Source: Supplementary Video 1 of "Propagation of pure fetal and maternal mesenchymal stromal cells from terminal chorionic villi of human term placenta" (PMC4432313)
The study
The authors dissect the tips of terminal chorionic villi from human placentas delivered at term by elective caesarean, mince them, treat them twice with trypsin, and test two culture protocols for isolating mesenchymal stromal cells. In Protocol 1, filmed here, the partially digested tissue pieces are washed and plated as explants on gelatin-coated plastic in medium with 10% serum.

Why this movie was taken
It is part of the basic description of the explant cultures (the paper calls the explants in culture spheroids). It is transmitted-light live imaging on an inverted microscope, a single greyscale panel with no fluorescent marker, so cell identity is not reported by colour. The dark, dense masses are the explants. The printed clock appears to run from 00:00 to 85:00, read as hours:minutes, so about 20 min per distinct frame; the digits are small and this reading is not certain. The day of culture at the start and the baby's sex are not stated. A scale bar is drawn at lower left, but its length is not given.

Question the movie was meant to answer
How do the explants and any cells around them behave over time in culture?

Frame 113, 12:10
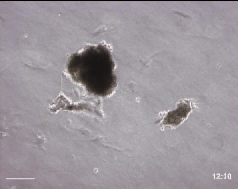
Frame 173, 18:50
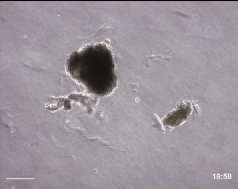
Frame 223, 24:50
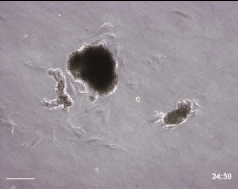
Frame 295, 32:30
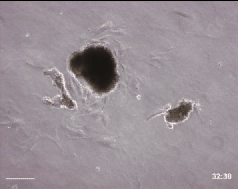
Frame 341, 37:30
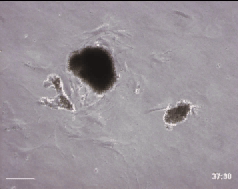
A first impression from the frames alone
The strip's swing away may end in capture by a resident cell on the plastic. Seen: the arm lies against the large explant at frame 197, stands against its flank at 219 and leans away by 223. From about frame 241 to 295 its tip points at, and seems to meet, a thin line running from a flat cell that was already there at the start. While this alignment lasts the arm stays extended. It then shortens and hooks over between about frames 307 and 341. The notes explain the reversal by uneven contraction or recoil and do not consider an outside anchor. Inference: a pre-existing flat cell may have caught the tip and pulled or held it, so cells on the plastic would help reposition tissue as well as the reverse. Overlap in projection is possible.

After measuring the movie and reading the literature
Swinging tissue arm overlaps a motionless surface line
In one event in one movie, a thin arm of placental tissue swings away from a larger piece and its tip comes to lie beside a faint line on the dish, but the swing is well under way before they can touch and the line shows no clear movement, so there is no evidence that a cell caught or pulled the arm.

A capture would need a label on the resident cell, a cut of the contact, or sampling finer than 20 minutes; none is available, so cause is untested. What can be tested is timing and whether the line responds.

The event is one swing of one arm in one movie. The free arm of a tissue strip lies against the large villus explant at frame 197, climbs its flank, leaves it at 221-223, and stands extended with its tip beside a faint line on the dish until about 295, then shortens and hooks over. That account by the first reader is sound. That the line belongs to a cell, and that it caught the arm, are not shown.

Timing is against a cell starting the swing. By frame 221 the arm has made 16 of 23 px of its lengthening and 43% of its rotation, with its tip at least 14 px from the clear end of the line and no strand seen in the gap. Yet timing does not exclude a late contribution: 38% of the rotation falls in the single unsampled interval 221-223, and the last 19% once the tip is at the line.

The line gives no clear sign of load. In 23 contact frames, matched for drift, it sits within 0.05 px of its place outside contact. As the tip retreats about 10 px (10 frames) the line is offset 0.19±0.15 px toward the arm, about the control scatter. That small offset goes against my reading. Imposed shifts of 0.5 px or more are recovered. The tip's process keeps pointing left when well clear of the line, and the small explant at right extends and loses a thin process with no such line in view, a loose control.

The line is not camera dirt: it drifts with dish debris and is absent from Video 2. It hardly changes for about 66 hours and stays while other cells crawl over it. A mark in the coating or a quiescent flat cell would both look so.

Best account, inferred: the arm leaves the explant, straightens, and later rounds up, perhaps helped by outgrowing cells; the meeting with the line is overlap. Passive adhesion there remains possible, at about one in ten.

Video 2 has no comparable arm. The paper reports rounding and migration only, in text, all five figures and the supplement. The nearest paper opened, PMC11078555, concerns explant traction in collagen. Little follow-up is warranted.

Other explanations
1. A resident cell catches and pulls the arm: about 3%. For: overlap, direction, and the large unsampled step at f221-223. Against: swing already under way; the line neither shortens nor shifts; no bridge seen at f221.
2. Passive holding: the tip adheres for some 7-8 h to a flat cell or feature at the line, then lets go: about 10-12%. For: plateau f233-295, shortening as the tip leaves at f295-307, and the +0.19 px dx at pull-off. Against: equally expected if the arm simply retracts; no clear recoil; the tip may just adhere to the gelatin.
3. Outgrowing cells between explant and strip push the arm: about 25% as a contributing force, overlapping with the preferred account. For: streak-like cells fill the gap from about f215. Against: they may fill a gap already opening; no force seen.
4. The line is camera dirt: rejected. It drifts with dish debris (r 0.94 y, 0.96 x) and is not found in Video 2 (NCC 0.49), whereas the dark oblong at top right is in both movies (NCC 0.95).
5. The line is a scratch, matrix streak or quiescent flat cell: not decidable at 238 x 189 px. It hardly changes for about 66 h and stays while cells crawl over it.
6. View shift as cause of the swing: rejected. A slow drift of about 2 px and a brightness fall start near f217-245, but the tip moves 28 px and the drift recurs elsewhere.

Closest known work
PMC4432313 (opened): the source; reports rounding of explants and outward migration, which covers the later shortening in general terms, not the swing.
PMC11078555 (passages opened) is the nearest other paper: spheroids and tumour explants pull on collagen by traction while cortical contractility keeps clusters compact. Same: contractile explants. Differs: collagen gel, tumour tissue, no capture of an explant arm by a resident cell.
PMC10400639 (abstract opening only): force between cells through matrix; differs: fibrous gels.
PMC5607343 (abstract opening only): stresses inside spheroids.
Five searches found no plate-resident cell catching a tissue explant. Nothing is left as new, because the capture itself is not shown.

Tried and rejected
Registration on the top of the frame was unsafe because the oblong there is fixed to the optics; line tests were redone against dish debris. The first phase-correlation injection control under-recovered x shifts (2 px read as 0.47), so I changed to normalised cross-correlation. A plain dark threshold lost the pale tip; a local threshold followed it with breaks. A median of eight spots as reference was dropped because it mixed optics marks, cells and the line's own head. Unmatched line offsets depended on drift, so drift-matched controls replaced them. My first wording, that most of the swing precedes contact, is true of length but not of rotation and was corrected.

